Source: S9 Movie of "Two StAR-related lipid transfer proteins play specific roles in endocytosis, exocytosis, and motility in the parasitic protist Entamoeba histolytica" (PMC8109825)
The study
The authors study two START-domain lipid transfer proteins, EhLTP1 and EhLTP3, in the parasitic amoeba E. histolytica. They silence or overexpress each one, measure uptake, secretion and movement, and film live trophozoites expressing GFP-tagged versions.

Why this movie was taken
It is the vector control for the movies of GFP-EhLTP1 and GFP-EhLTP3. The trophozoites (HM-1:IMSS background) carry the empty pEhExGFP vector, so green is GFP alone, not fused to either protein. The caption mentions no host cells or fluorescent dextran, and only green is seen in the two frames checked. Single panel, live imaging on a Zeiss LSM780 with a 63x oil objective at 35 °C. Scale bar 10 µm. There are 119 frames; no clock is printed and the frame interval for this movie is not stated. In the last frame the lower part is blank, possibly an incomplete scan.

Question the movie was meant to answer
In control cells, where in the cell is GFP alone, and how do cell shape, cell surface and position change over time?

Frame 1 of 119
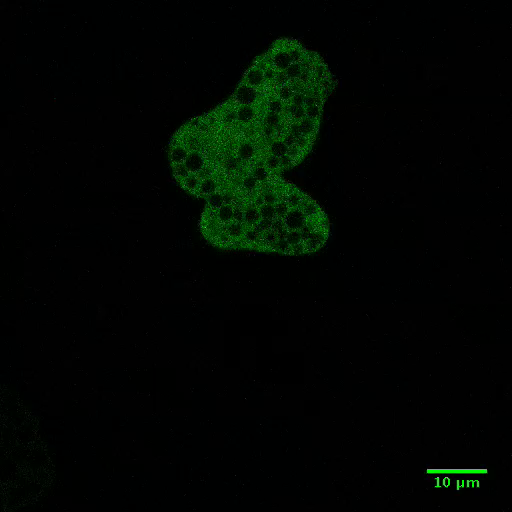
The trophozoite is a motile amoeba that drives itself by actomyosin: cortical contraction raises internal pressure, cytoplasm flows into blunt pseudopods or blebs, and the rear is drawn in, often as a wrinkled uroid. It also feeds constantly by endocytosis, so its cytoplasm is crowded with vacuoles. START-domain proteins such as EhLTP1 and EhLTP3 are expected to carry lipids between membranes. Here GFP carries neither, so this cell sets the baseline: any membrane enrichment or altered movement with the fusions must exceed what free GFP and normal motility produce.

GFP fills the cytosol almost evenly, with no brighter rim at the plasma membrane or around vacuoles, as expected for a soluble protein with no membrane-binding domain. Membrane-bound compartments up to about 3 µm wide exclude it; most are probably endocytic vacuoles, and the nucleus cannot be picked out. The cell is about 36 µm long and strongly polarised in shape, with broad, smooth lobes on either side of a waist. Cytosol looks continuous through that waist, favouring one cell extending lobes, though two tightly apposed cells remain possible. A small ragged patch on the upper flank could be a uroid, but one frame cannot give direction. A second, very dim trophozoite at the field's edge probably expresses less GFP or lies out of focus.

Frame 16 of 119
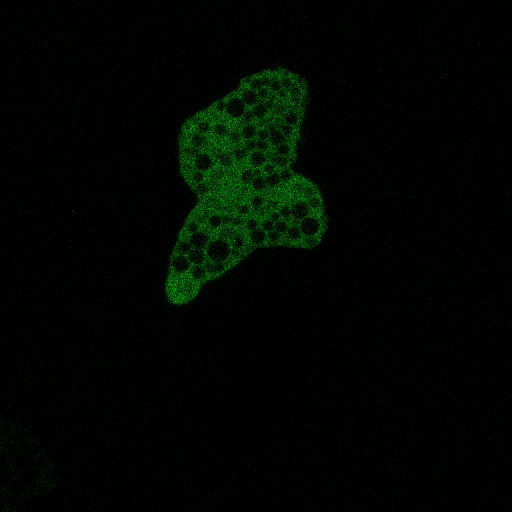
The trophozoite puts its outflow into one new pseudopod and moves its body toward it. The corner of the lower lobe bulges early and lengthens steadily by roughly 12 µm, then stalls over the last few frames, while the lobe beside it stays put. The opposite end draws in by about 5 µm, and the ragged flank patch retracts with it, supporting the uroid reading. Rear contraction probably pushes cytoplasm forward where the cortex is weaker, though actin polymerisation at the tip could contribute.

Vacuoles are carried into the pseudopod behind its tip, one apparently having come through the waist, so a single cell with continuous cytoplasm is now more likely. GFP is brighter in the tip partly because vacuoles stay out of it, but the tip is also brighter than vacuole-free cytoplasm at the waist, so it probably excludes smaller organelles too; no membrane rim appears. That smooth zone near the waist, about 7 µm across, could be the nucleus, since free GFP is small enough to enter it, or just clear cytoplasm.

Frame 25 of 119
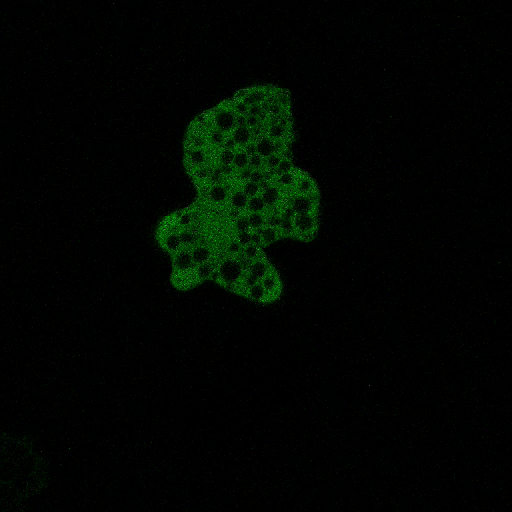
The trophozoite abandons its leading pseudopod and redirects outflow to two new sites on its flanks. The larger lobe swells from the inner flank, grows quickly, then advances more slowly to about 9 µm, while a smaller bulge emerges opposite and reaches about 4 µm. The old tip stalls and pulls back 2 to 3 µm. The opposite end keeps withdrawing steadily, so contraction there probably maintains pressure while the cortex yields at new places. The small bulge begins as a clear, vacuole-free cap that vacuoles later enter, resembling a bleb, although cortical detachment cannot be seen without a membrane or actin marker.

Cytoplasm streams forward: vacuoles fill the waist, and the largest is carried toward the new lobe. The smooth zone moves about 5 µm with this flow as one compact body, with vacuoles passing around it, which strengthens the nuclear reading. GFP stays diffuse throughout, with no membrane rim even on freshly formed lobes.

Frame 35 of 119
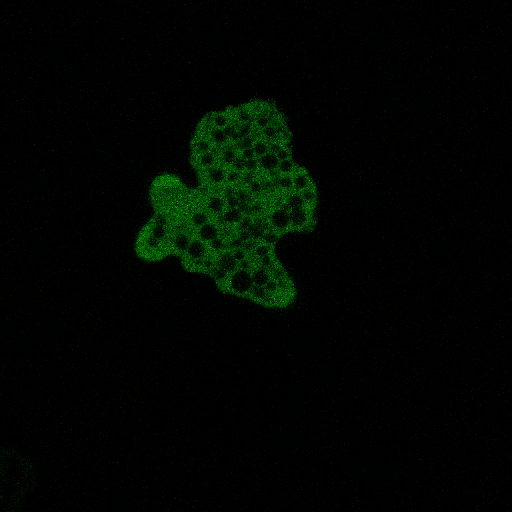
The trophozoite spreads forward pressure over several competing outlets, so it changes shape more than it travels. The small flank bulge lengthens by about 4 µm and then stalls, while the larger lobe creeps forward about 2 µm and the abandoned tip is absorbed. From about two-thirds through the interval, a fresh rounded lobe swells beside the stalled bulge to about 5 µm, initially free of vacuoles and fast, as expected of a bleb, though actin-driven outflow is not excluded. The opposite end withdraws another 2 to 3 µm and its margin becomes scalloped, consistent with a contracting cortex gathering surplus membrane into a uroid.

The smooth zone flows toward the new lobe, with vacuoles caught in a narrow crescent between it and the stalled bulge. It then turns into the base of the new lobe, about 6 µm across and still free of vacuoles, where it blends at its edge with clear cytoplasm. Its passage as one body keeps the nuclear reading alive, but without a lasting outline clear cytosol moving in bulk is equally plausible. GFP remains diffuse, with no membrane rim on the new surface.

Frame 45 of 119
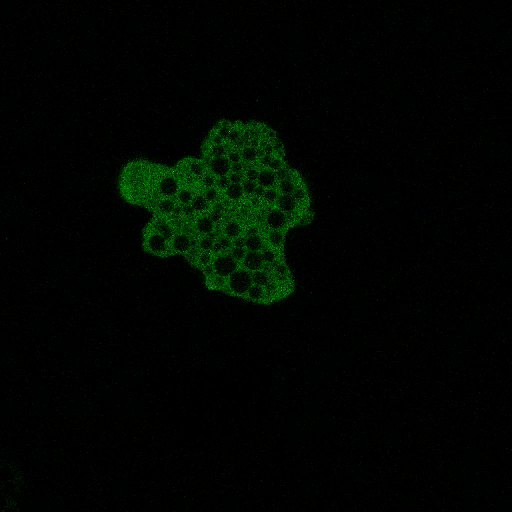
The trophozoite now concentrates its outflow in the fresh lobe, which becomes the leading protrusion and advances in steps to about 5 µm. It swells quickly, pauses, then pushes a narrow, vacuole-free bulge from its own tip. That bulge widens into a smooth rounded cap by the end. A new bulge on an existing one fits repeated blebbing, probably where pressure finds a weak patch of cortex, though local actin assembly could also do this.

The other outlets lose out: the older flank bulge shrinks by about 1 µm and the large lobe stalls. The rear draws in another 3 µm, keeping its scalloped edge, so the cell becomes more compact. Vacuoles follow into the base of the leading lobe but not its cap.

A faintly dimmer, rounded zone in that cap hints that the smooth body may persist, so a nucleus remains possible but unproven. GFP stays cytosolic, with no sustained membrane rim.

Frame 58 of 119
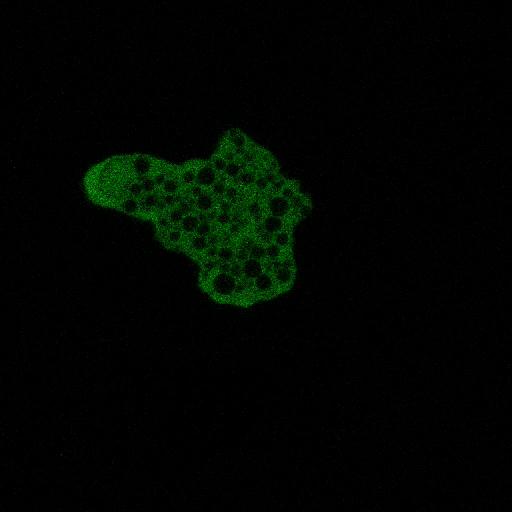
The trophozoite consolidates the leading lobe into a broad pseudopod. Its tip advances steadily by nearly 6 µm over the first two-thirds of the interval, then nearly stalls. The base widens, the older flank bulge is absorbed, and vacuoles stream several micrometres forward, so cytoplasm now follows the protrusion rather than filling only its cap. A smaller, initially vacuole-free bulge rounds out the lower lobe early, then stops, so outflow is still not limited to one site. The rear end narrows to a blunt peak as its shoulder withdraws, probably through cortical contraction.

Behind the tip, a smooth zone 6 to 7 µm across gains a faint curved front outline that stays put once the tip stalls. Its vacuole-free interior fits the nucleus, but the arc lies where the lobe's own edge was a few frames earlier, so old cortex left behind by a bleb fits at least as well. The tip in front of the arc is a cap 2 to 3 µm deep, about a third brighter than the zone behind although neither holds vacuoles. The cap probably excludes small organelles as well; it is far too deep to be a membrane rim. Free GFP can therefore brighten a pseudopod without recruitment, and bright tips alone would not show recruitment of a GFP fusion.

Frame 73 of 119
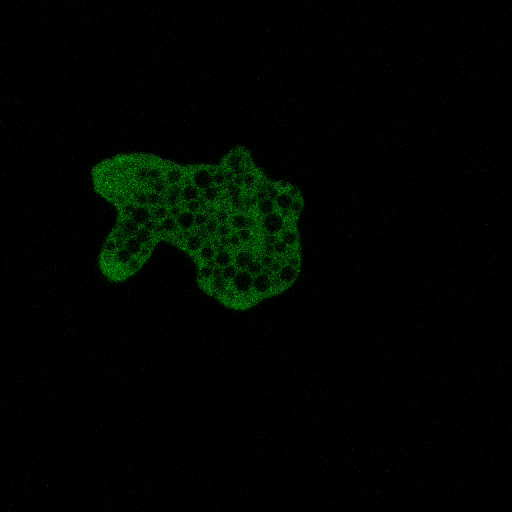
The trophozoite shifts its outflow again, opening a new pseudopod from the flank just behind the leading lobe. Clear cytosol first gathers there as a vacuole-free bright patch, which blurs as it bulges slowly by about 2 µm, perhaps because it starts outside the focal plane. It then extends abruptly into a rounded lobe and slows, ending 10 to 11 µm long. Vacuoles follow into its shaft but stay out of the tip. This clear-then-filled order and burst-like growth resemble the earlier blebs, although actin-driven extension remains possible.

The leading tip holds almost still until this outlet opens, then draws back 1 to 2 µm, suggesting that the two share one pool of pressurised cytoplasm. The rear peak withdraws another 2 to 3 µm, so contraction there probably still supplies the force.

The smooth zone remains in the old lobe while its curved outline fades, leaving its identity unresolved. GFP stays cytosolic, with no membrane rim on the new pseudopod.

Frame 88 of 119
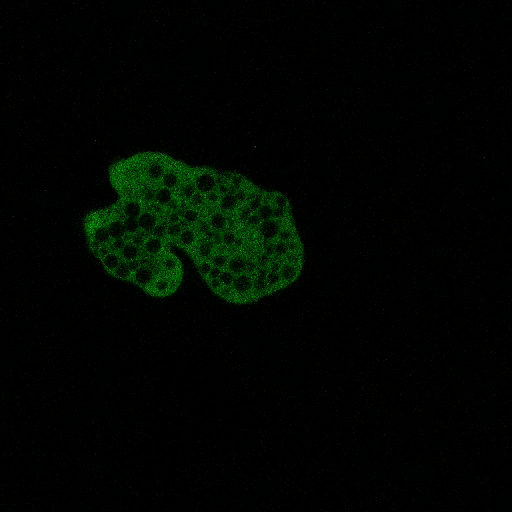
The trophozoite makes the flank pseudopod its main outlet by budding new lobes from its sides rather than lengthening it. A faint bulge on its inner side becomes a rounded, vacuole-free lobe within a few frames and reaches about 6 µm, then stops as vacuoles enter. As it stops, a second clear cap pushes out about 3 µm on the opposite side, toward the old leading lobe, and is still growing at the end. Together they broaden the pseudopod. This sequence again fits pressure-driven blebbing, though actin could contribute.

Meanwhile, the old leading lobe retracts steadily by about 3 µm and the rear peak flattens by about 4 µm, supporting a shared, pressurised cytoplasm fed partly by rear contraction. The inner lobe leaves a narrow cleft beside the main body; it stays open, so no uptake is shown.

Vacuoles enter the base of the old lobe, reducing its smooth zone, and another smooth patch of 4 to 5 µm is visible in the rear body. Lack of vacuoles alone therefore cannot identify the nucleus. GFP remains cytosolic without a membrane rim.

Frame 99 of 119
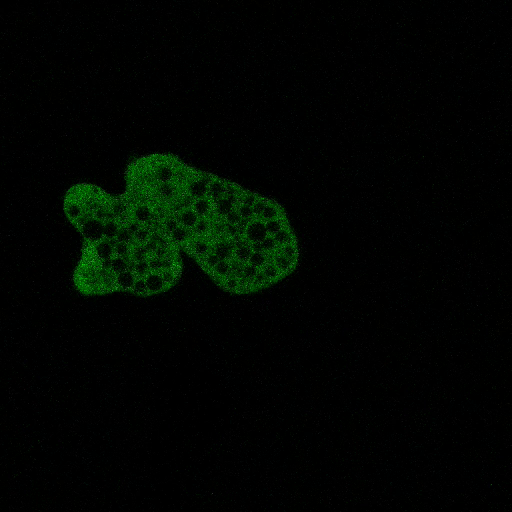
The trophozoite splits its main pseudopod into two competing fronts. The clear cap facing the old leading lobe extends by roughly 5 µm, then stalls about two-thirds of the way through. While it is still growing, a second vacuole-free lobe starts to swell from the pseudopod's outer side; it speeds up as the first stalls and reaches nearly 6 µm, still advancing at the end and leaving a concave flank between them. This overlapping relay again fits pressure escaping wherever the cortex yields, though local actin assembly could also select the sites.

Vacuoles enter the first lobe, while the newer one remains clear and therefore brighter. The old leading lobe retracts nearly 3 µm and the rear withdraws 1 to 2 µm, so redistribution from other lobes probably adds to rear contraction in supplying the outflow. The inner lobe loses its hooked shape and the cleft beside it becomes shallower without sealing, which argues against uptake there.

Vacuoles encroach on the rear smooth patch, making clear cytoplasm more likely than a nucleus. Free GFP still forms no membrane rim.

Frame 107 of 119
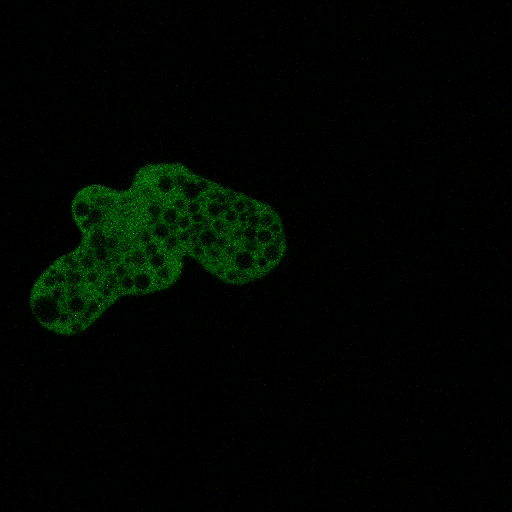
The trophozoite resolves the contest between its two fronts: the outer lobe wins and becomes the leading pseudopod, extending by about 8 µm. It is still a clear cap at first, then rounds up as vacuoles pour in, and keeps advancing without the earlier stall. The rival lobe fills with vacuoles and draws back 1 to 2 µm, the old leading lobe shrinks by about 2 µm, and the rear withdraws 2 to 3 µm, so both rear contraction and drainage of other lobes probably feed the outflow. With one dominant front, the cell's centre moves about 0.5 µm per frame, roughly twice its pace in the previous interval.

Forward streaming outpaces the tip. A large vacuole, about 3.5 µm wide, appears as a blurred dim area at the pseudopod's base, probably rising into focus although fusion is possible, and reaches the leading edge within a few frames. Vacuole exclusion from tips is thus temporary. GFP squeezed between this vacuole and the surface forms a thin cytosolic layer that could mimic a membrane rim.

A smooth zone about 7 µm across becomes distinct in the central body, next to the base of the old leading lobe. It could be the earlier smooth body drifting back out of that lobe, but vacuoles blur the handover, and clear cytoplasm is not excluded.

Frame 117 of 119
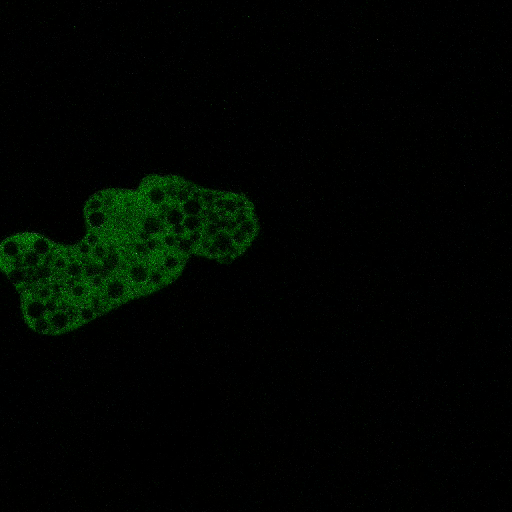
The trophozoite keeps travelling at about 0.5 µm per frame by combining strong rear contraction with a redirected front. The rear lobe narrows and withdraws by 4 to 5 µm, its smooth edge becoming scalloped and its vacuoles crowded, consistent with actomyosin contraction gathering surplus membrane into a uroid. The leading pseudopod first advances about 3 µm, then pulls back slightly once a clear cap bursts from its flank. That lobe grows by more than 1 µm per frame, fills quickly with vacuoles and reaches the field edge, so its full length is unknown. The two older lobes retract by 1 to 2 µm, again suggesting shared pressure, although actin assembly could help select the new site.

The large vacuole near the former tip fades within a few frames, which fits movement through the focal plane better than fusion; nothing shows it discharging. The smooth central zone keeps its place and its 7 µm width while vacuoles pass alongside, modestly reviving the nuclear reading, but it has no clear envelope. GFP remains cytosolic, with no membrane rim even at the contracting rear.

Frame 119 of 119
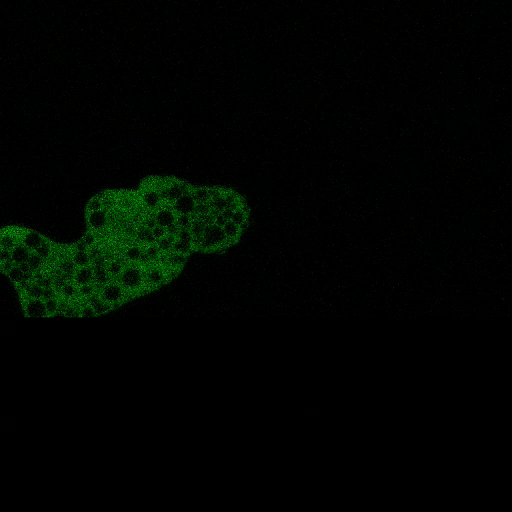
The trophozoite keeps squeezing its rear while cytoplasm flows toward the new flank lobe. The rear withdraws by roughly another 1 to 2 µm, and its vacuoles shift forward through the neck. At the front, more vacuoles enter the flank lobe, which widens slightly at its base. Its tip lies outside the field, so its advance cannot be measured.

The rear margin becomes rounder and less scalloped as it retracts, so those folds were short-lived and the uroid reading is weaker. The surplus membrane may have spread out or left the focal plane; its uptake is not shown.

The older lobes barely move. The former lower tip is unchanged at first, and its later absence is only an unfinished scan. The smooth central zone holds its place as vacuoles pass, so a nucleus remains possible but unproven.

Free GFP is still cytosolic, giving the fusions a baseline without sustained membrane enrichment in a cell that constantly reshapes itself.

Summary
The trophozoite moves as a pressurised, contractile bag: cortical contraction probably drives cytoplasm out wherever the cortex yields, while rear withdrawal recovers surface. Frame interval is unstated, so times are frame numbers. From 1 to 16 one pseudopod grew about 12 µm; by 25 it had stalled and flow turned to the flanks. Outlets competed from 25 to 45, until one lobe dominated and broadened by 58. A new flank pseudopod, 10 to 11 µm long, opened by 73, budded from its sides to 88, and split into two fronts by 99. The outer front won by 107, then a further flank lobe burst out by 117 and reached the field edge. New lobes usually began as clear caps, grew fast, then slowed as vacuoles streamed in, as expected of blebs, although actin-driven growth was never excluded. The rear withdrew in every interval. The cell's centre moved roughly 18 µm by frame 99 and 27 µm by 117; its pace fell below 0.2 µm per frame while outlets competed and rose to 0.5 once one front led.

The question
Free GFP stays in the cytosol. Vacuoles exclude it, and neither the plasma membrane nor vacuole membranes show a sustained rim; frames 1, 35, 73, 99 and 119 show this, including on new lobes and the retracting rear. Vacuole-free caps are brighter, typically about 40% above the vacuole-free cell interior (58, 73, 99), so missing vacuoles alone do not explain them; exclusion of smaller organelles probably adds to it. The brightest caps in the GFP-EhLTP1 companion movie exceed the interior by a similar amount, so a bright cap alone cannot show recruitment, although so few cells cannot settle it. An earlier study reported no pseudopod accumulation of GFP alone (PMC9122207). Shape changes continually from two broad lobes to several competing ones; the surface alternates between smooth caps and scalloped, withdrawing margins (35, 117), and the cell advances by switching outlets. The movie answers clearly for cytosol and shape, but only partly overall: nuclear GFP is unresolved, true speed is unknown, and one cell in one plane cannot represent all controls.

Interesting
First, a new outlet often opens as older lobes stall or retract (25, 73, 99), while the cell's area in this plane stays within a few per cent of its mean. This could mean that lobes share one pressure pool. I am moderately confident of the pattern, less so of the cause. Volume imaging with cortical actin and membrane markers, plus myosin inhibition or local laser ablation of the cortex, would test it.

Second, new lobes often arise on existing ones (45, 88, 117), perhaps because the cortex is still weak there, or because actin assembles locally. At 58 a faint arc behind the cap lies where the lobe's edge had been, as old cortex would. The pattern is fairly certain, the mechanism a guess. Faster imaging of LifeAct with a membrane dye would show whether membrane detaches before actin returns.

Third, a smooth body 6 to 7 µm across can be followed from the waist (16) into the leading lobe (58) and its remnant (88); a similar one in the central body (107 to 119) may be the same, but the link is blurred. It could be a nucleus containing GFP or gel-like cytoplasm. In the GFP-EhLTP3 companion movie a round body dimmer than cytosol, probably the nucleus, stands out; none does here, as expected if GFP alone enters it. Confidence is low to moderate. Live DNA staining, with photobleaching of the zone to measure GFP exchange, would separate them.

